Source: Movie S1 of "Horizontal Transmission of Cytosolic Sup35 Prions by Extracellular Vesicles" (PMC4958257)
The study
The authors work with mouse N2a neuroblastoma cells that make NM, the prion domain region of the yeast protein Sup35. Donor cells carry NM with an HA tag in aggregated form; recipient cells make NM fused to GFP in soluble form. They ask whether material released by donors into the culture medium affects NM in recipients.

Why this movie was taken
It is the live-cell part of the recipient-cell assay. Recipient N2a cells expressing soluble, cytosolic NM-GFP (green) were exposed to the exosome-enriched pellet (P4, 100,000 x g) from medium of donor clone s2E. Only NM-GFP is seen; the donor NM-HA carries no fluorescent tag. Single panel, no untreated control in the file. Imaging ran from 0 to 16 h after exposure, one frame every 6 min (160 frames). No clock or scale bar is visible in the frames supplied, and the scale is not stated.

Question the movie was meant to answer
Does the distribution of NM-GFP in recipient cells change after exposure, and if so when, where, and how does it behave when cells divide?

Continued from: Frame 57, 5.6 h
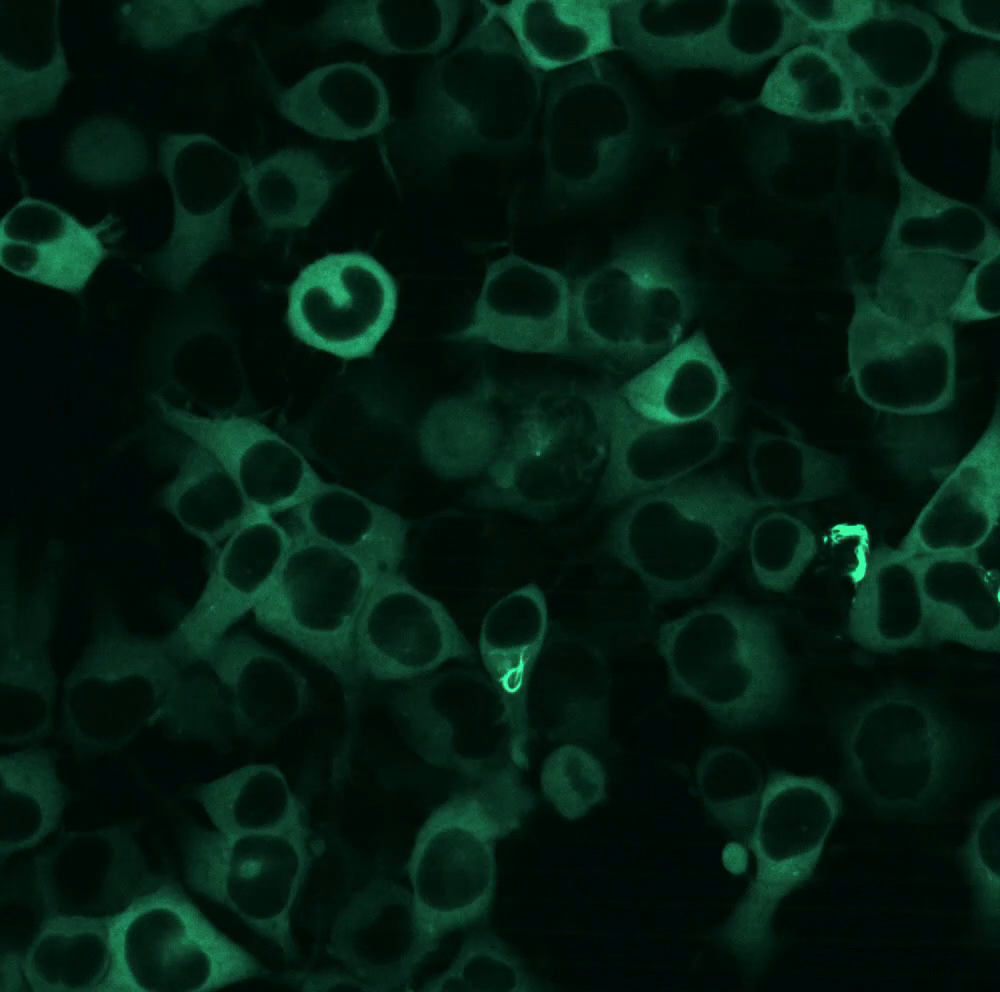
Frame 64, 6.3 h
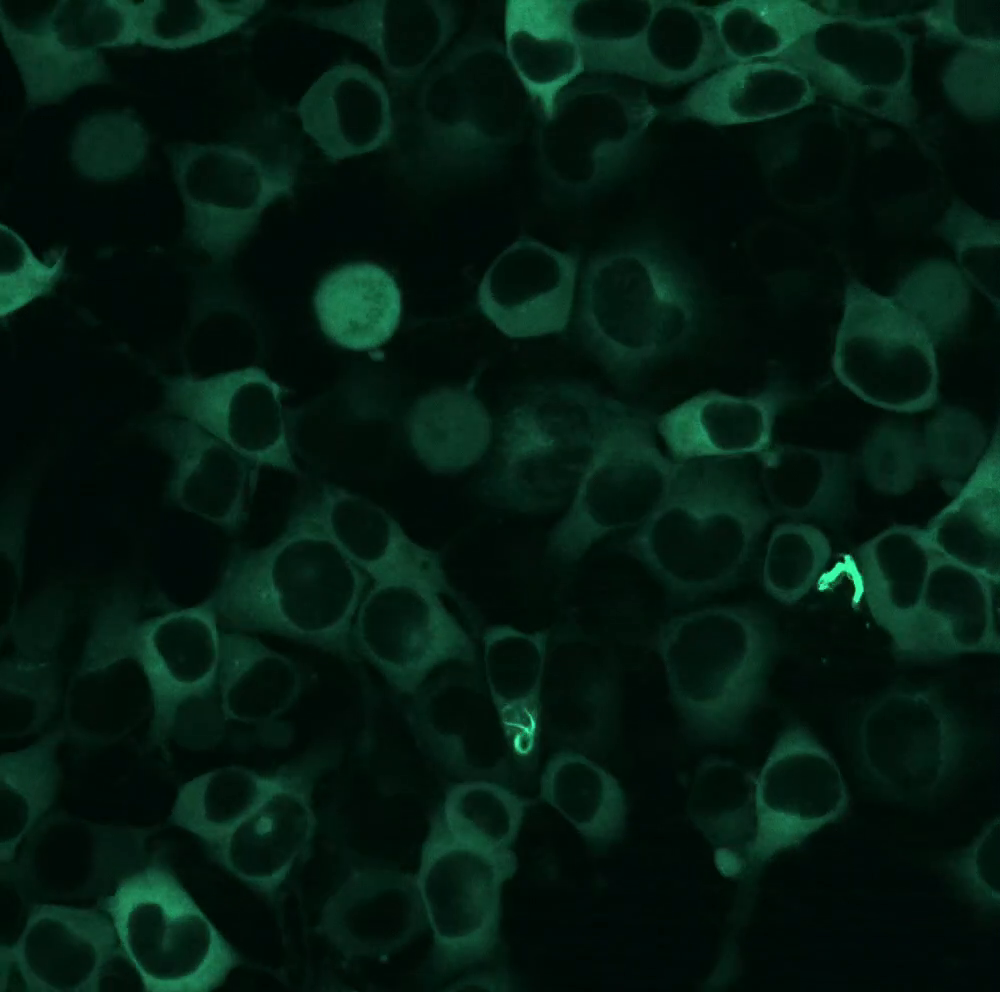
Recipient cells now complete divisions while their NM-GFP stays soluble. The two lower-centre daughters both exclude NM-GFP from re-forming nuclei by 5.7 h, have distinct dark nuclei by about 6.0 h and then spread; neither inherits a visible aggregate, and none was visible in the parent. A foci-free cell on the right that rounded by 4.9 h is single at 6.2 h and two small cells at 6.3 h, about 1.5 h after entering mitosis. The bright round cell at the upper left loses nuclear exclusion between 5.8 and 6.0 h; patchy gaps in its NM-GFP probably mark condensed chromosomes.

In the small converted cell, the bundle gains strands and fans through the narrowed cytoplasm behind the nucleus, while the perinuclear cytosol dims. This strengthens the case for soluble-pool depletion. The right-hand aggregate compacts from a bracket into a thick bent bundle, in cytosol that stays nearly dark, consistent with lateral association rather than recruitment. Neither converter divides.

The possible right-edge conversion is no longer visible. A tiny focus in one central-cluster cell recurs without growing, so it remains tentative. That cluster loosens as one cell migrates away.

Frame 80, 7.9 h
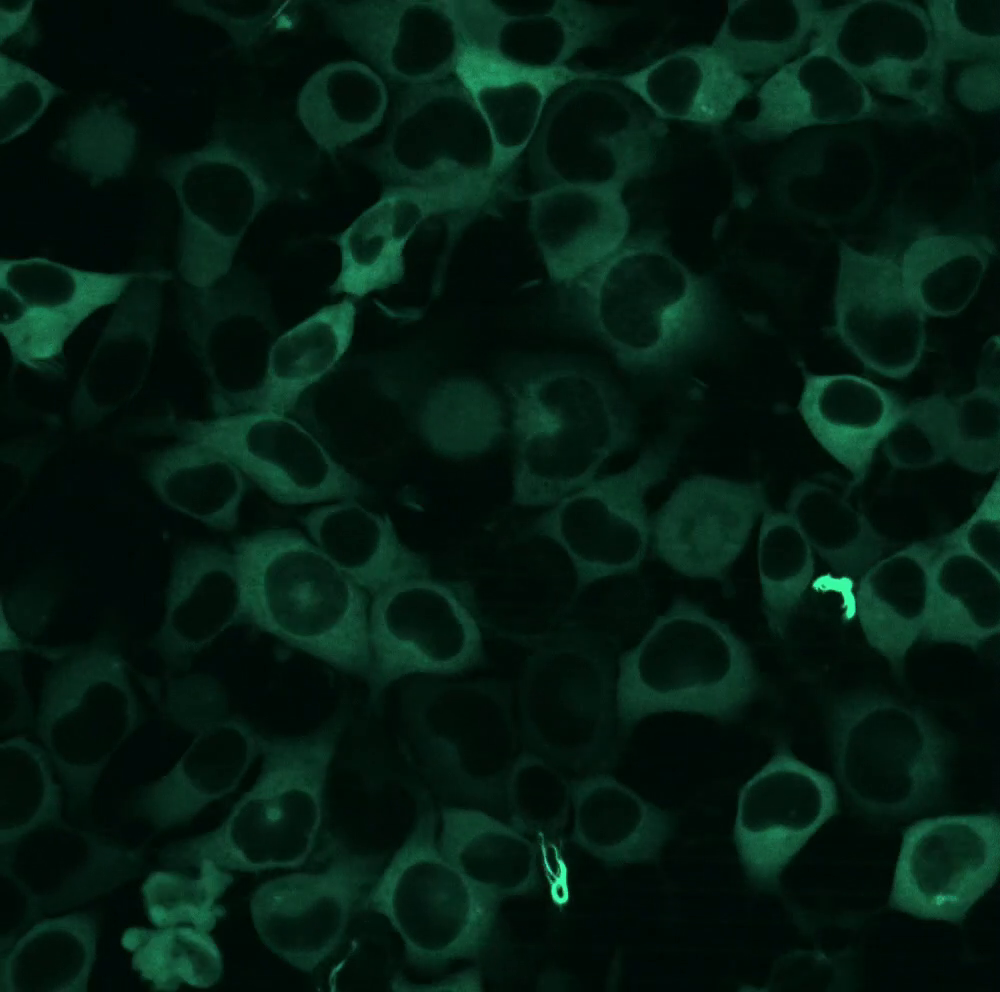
Recipient cells carrying only soluble NM-GFP keep dividing, while the converted cells remodel aggregates without dividing. The rounded upper-left cell cleaves between 7.1 and 7.4 h; its daughters look ruffled at 7.6 h, then spread with dark nuclei and no clear foci. The bright lower-left cell loses nuclear exclusion by 6.6 h and becomes two blebbing daughters by 7.9 h; vigorous cortical blebbing is common as cells leave mitosis. A mid-right cell now shows a ring-shaped NM-GFP-poor centre, probably prometaphase chromosomes.

In the small migrating converter, the fan of strands gathers into a thick loop with two trailing strands, and the perinuclear cytosol is now nearly dark, supporting soluble-pool depletion. The right-hand bundle bends without clear growth. A strand entering at the lower edge by 7.4 h probably marks another converted cell. Bright specks beside a lower-right nucleus are new but tentative.

The mid-field disk, round for almost seven hours, is more likely arrested or detached than in slow normal mitosis.

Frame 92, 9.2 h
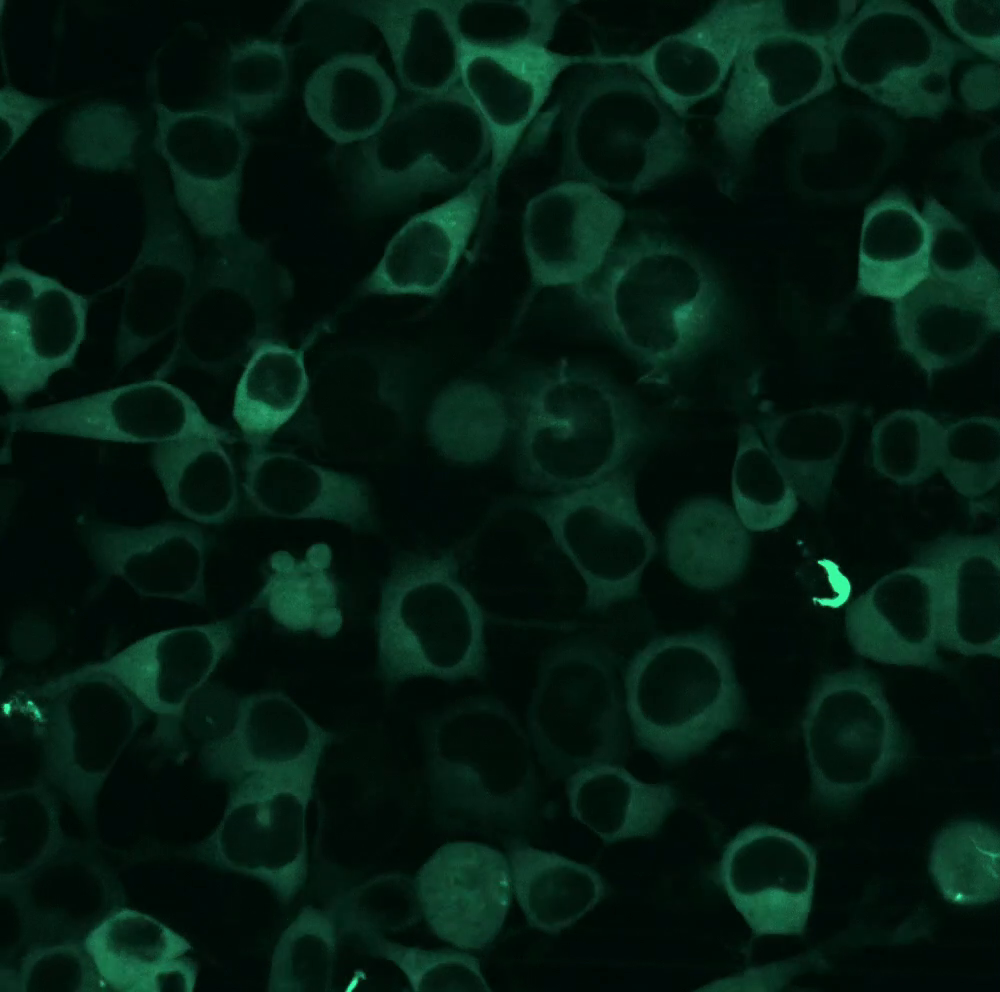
Two recipient cells with NM-GFP foci now appear to enter mitosis, so aggregation does not necessarily block mitotic entry. The lower-right cell, whose specks I called tentative at 7.9 h, loses nuclear exclusion at about 8.0 h and rounds. By 9.2 h it carries a bright peripheral focus and fine strands within abundant diffuse NM-GFP, which makes conversion convincing. A lower-centre cell gathers small foci beside its nucleus from about 8.6 h, then makes the same switch between 9.0 and 9.2 h with the foci at its edge. In both, aggregates form before nuclear envelope breakdown and persist after it; how daughters share them remains unseen.

A foci-free cell in the central cluster rounds by 8.2 h, then blebs from about 8.7 h without a visible furrow, so disturbed mitotic exit and death are both possible.

At the left edge, clustered puncta come into view by about 8.6 h, probably another converted cell. The migrating converter's loop compacts before it leaves the field, while the right-hand bundle bends into a crescent without obvious growth, its cytosol still depleted.

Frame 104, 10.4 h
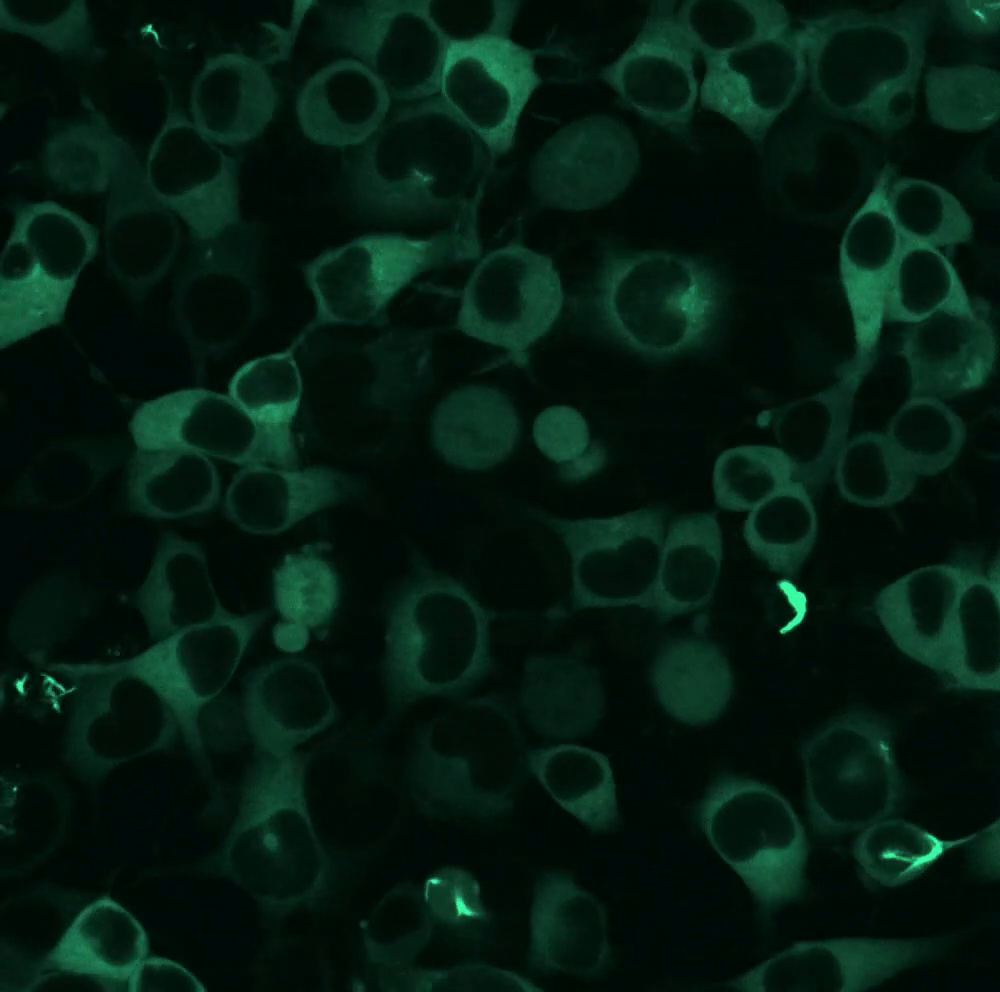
Recipient cells now show NM-GFP aggregates outlasting mitosis and growing soon afterward. The lower-right mitotic converter is partly out of view at 9.6-9.8 h; by 10.0 h a smaller cell with a dark nucleus occupies that area, and its branched bundle tapers into a process reaching a neighbour at the edge. It is probably a daughter that kept aggregate, perhaps beside its sister, but cleavage was not seen. In the lower-centre cell, still without a nucleus, edge foci cluster by 9.6 h and become thick strands by 10.4 h. Its diffuse NM-GFP falls only slightly, so these fibrils elongate within a mitotic cell that still has plenty of soluble protein.

Foci-free cells still divide: a round mid-right cell cleaves between 9.4 and 9.6 h, and its probable daughters re-form nuclei by 10.0-10.2 h. The large mid-field cell's juxtanuclear signal disperses on rounding at 9.6 h, arguing against my tentative aggregate there; it then shrinks and blebs, so its fate is unclear.

Small fibrillar foci appear in the bilobed-nucleus cell near the top and another at lower right, suggesting that conversion is spreading asynchronously, whether seeded or spontaneous.

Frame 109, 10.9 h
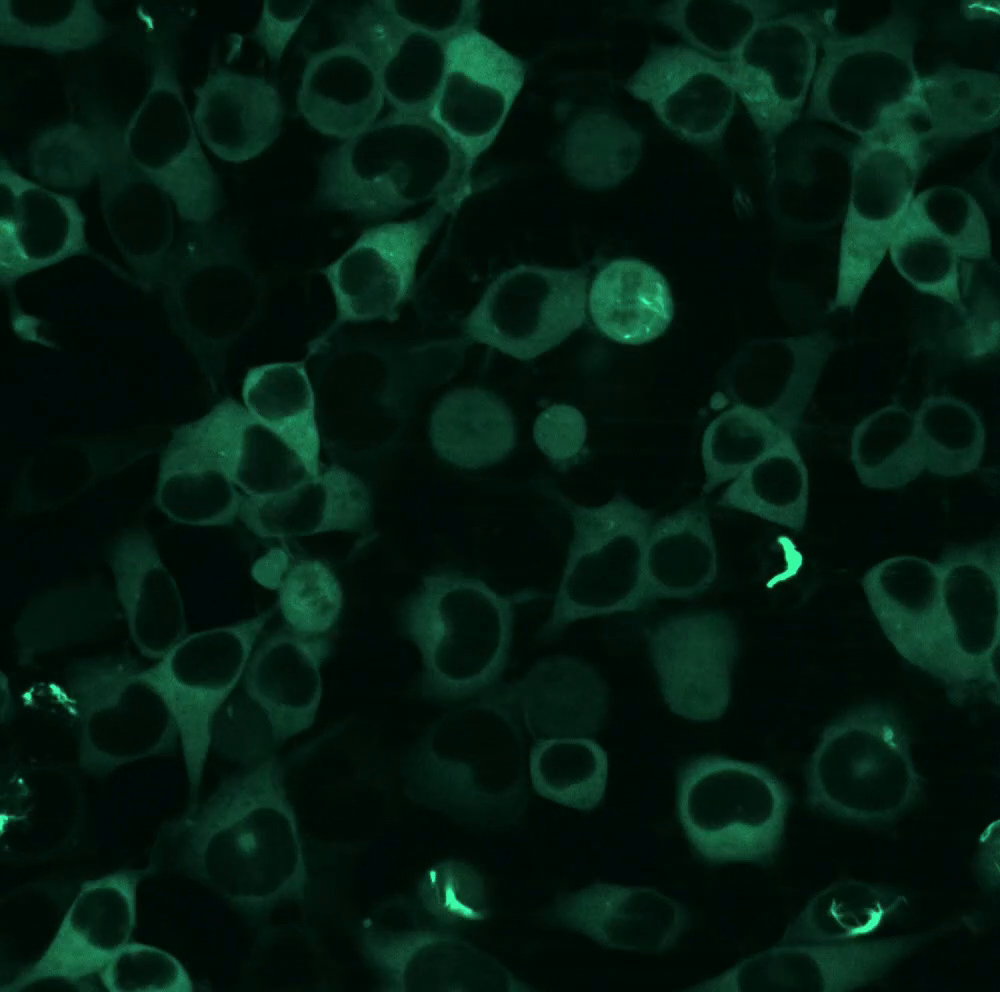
A newly converting recipient cell now carries its NM-GFP aggregate into mitosis. In the large cell right of upper centre, foci beside the nucleus become short fibrils by 10.5 h. At 10.6 h NM-GFP floods the nuclear space, probably through envelope breakdown, and by 10.7 h the cell is round. Its fibrils then look longer and spread along one side, within plentiful diffuse NM-GFP. Continued recruitment could explain this, though rounding may simply bring more fibrils into focus. NM-GFP-poor patches near the middle are probably chromosomes; no cleavage is visible yet, so inheritance remains untested here.

Older aggregates mainly rearrange. In the probable lower-right daughter, the process withdraws by 10.6 h and the branched bundle curves into an arc along the nucleus, perhaps following cell shape. The right-hand bundle straightens slightly without clear growth, and the lower-centre strands persist in a cell that has not yet divided. In the bilobed-nucleus cell the small foci stay beside the nuclear cleft but look fainter by 10.9 h, probably because they lie partly out of focus.

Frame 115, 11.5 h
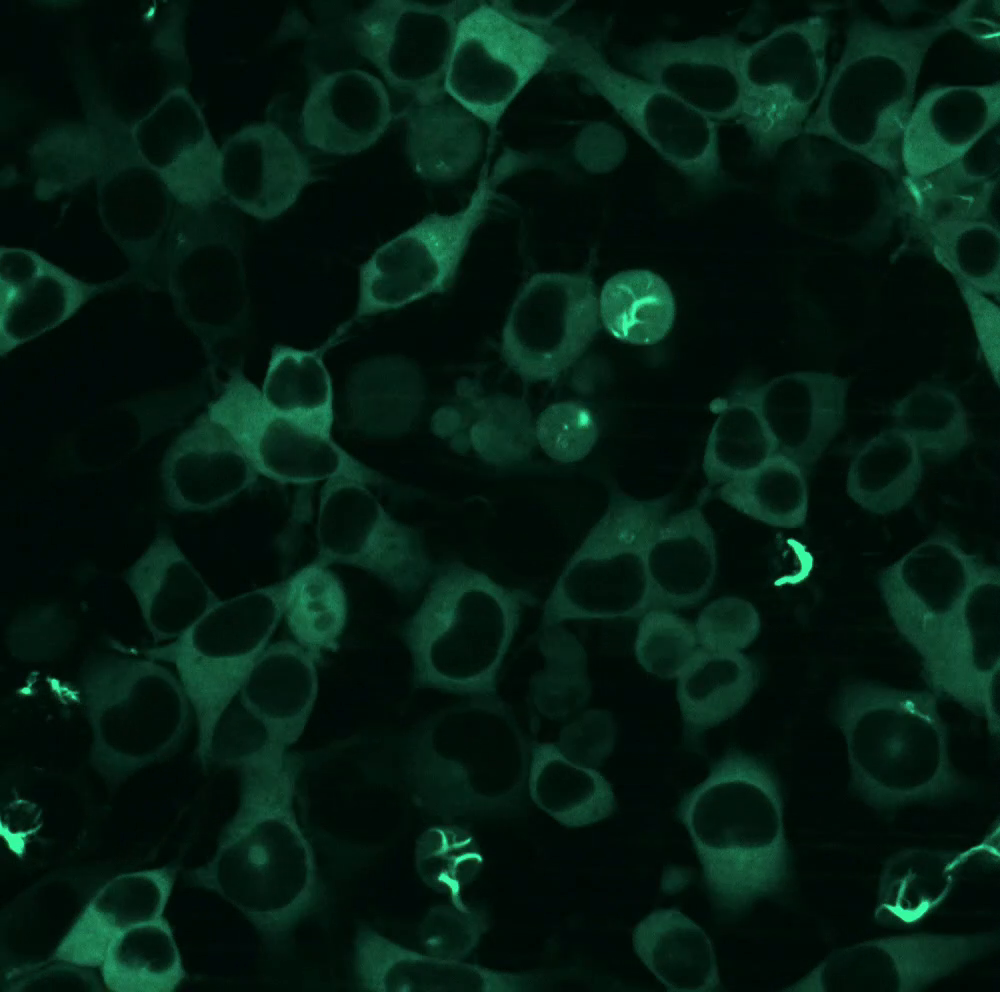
A recipient cell now divides with its NM-GFP aggregate, and both daughters receive some. The lower-centre converter, in mitosis since about 9.1 h, elongates at 11.2 h and is two cells by 11.3 h. The upper daughter keeps most of the branched bundle, the lower one holds a single small focus, and a strand from the bundle reaches across to it. Partition is therefore possible but unequal.

Conversion also spreads. The round mitotic converter right of upper centre looks smaller and speckled at 11.1 h, probably because a different level of it is in focus; by 11.4-11.5 h its long fibrils merge into a thick branched bundle, still without a nucleus. The small round mid-field cell, nucleus-free since 9.6 h, gains specks by 11.2 h and one bright focus by 11.4 h, so foci can first appear during mitosis. Short fibrils emerge beside an upper-right nucleus and at the right edge. The bilobed-nucleus cell loses nuclear exclusion at 11.1 h, keeping foci at its edge.

In the lower-right converter, a strand extends through a process toward the edge cell, perhaps linking sisters; transfer is unproven. A foci-free lower-mid-right cell divides by 11.0 h. The long-rounded mid-field disk blebs into lobes from 11.1 h, so late mitotic exit or death are both possible.

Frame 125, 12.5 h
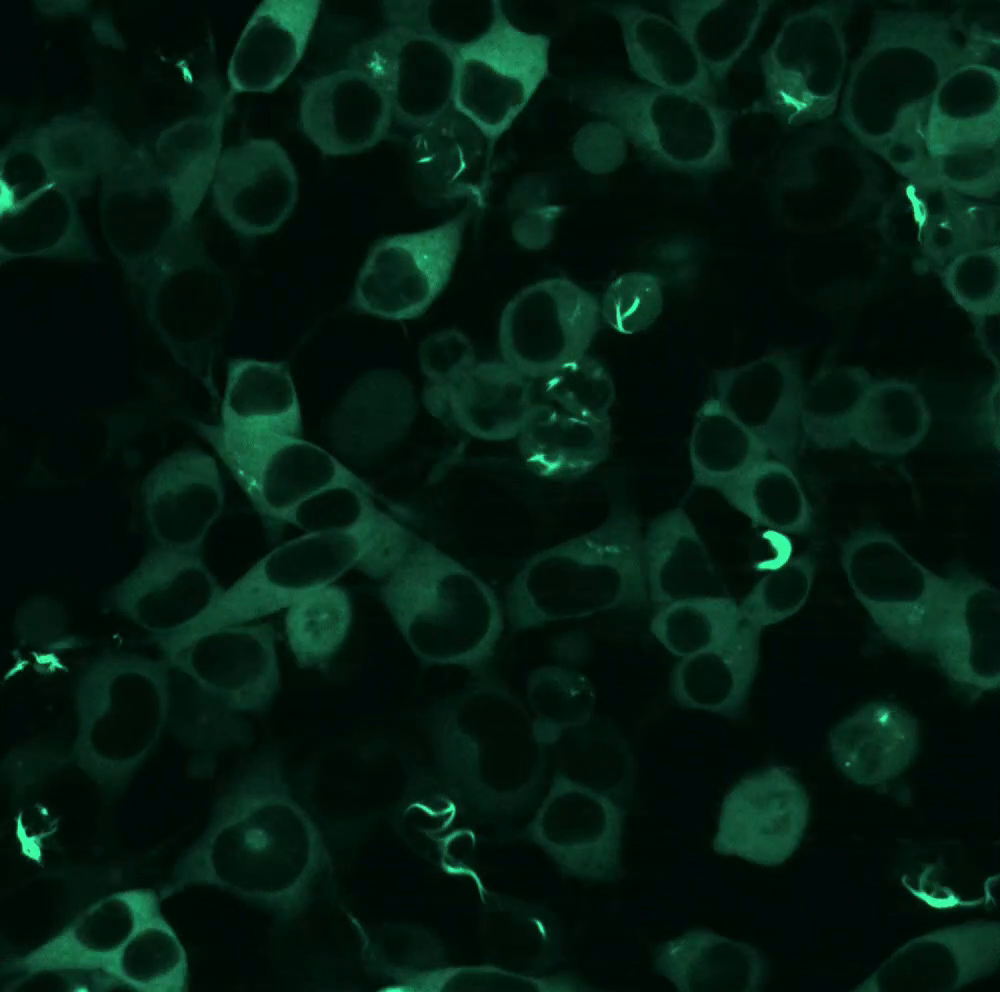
Two daughters of an aggregate-bearing cell now both re-form nuclei with NM-GFP fibrils inside them. In the lower-centre pair, dark nuclei are clear by 11.7-11.9 h; the upper daughter's strands uncoil and one stretches to its sister, whose own focus lengthens into a short rod.

The small round mid-field cell, mitotic since 9.6 h, is replaced by two adjoining cells that exclude NM-GFP from nuclei at the same time, about 12.1 h, and both carry strands. They are probably sisters sharing aggregate, although a separate lobe already lay beside the round cell at 11.6 h and no furrow is clear. In the rounded bilobed-nucleus cell, edge foci become fibrils from 11.8 h while its diffuse NM-GFP dims. The lower-right cell with a juxtanuclear focus loses nuclear exclusion by 11.7 h and shows bright foci among probable chromosomes by 12.5 h; a foci-free neighbour follows by 12.2 h and stays diffuse.

The earlier mitotic converter stays undivided, and its diffuse NM-GFP falls to about half between 11.1 and 12.5 h as its rods persist, fitting recruitment or cell decline. The upper-right speckled cell consolidates a bundle. In the lobed mid-field disk, dark nuclear areas return by 11.6 h, so it probably leaves mitosis after about ten hours rather than dying.

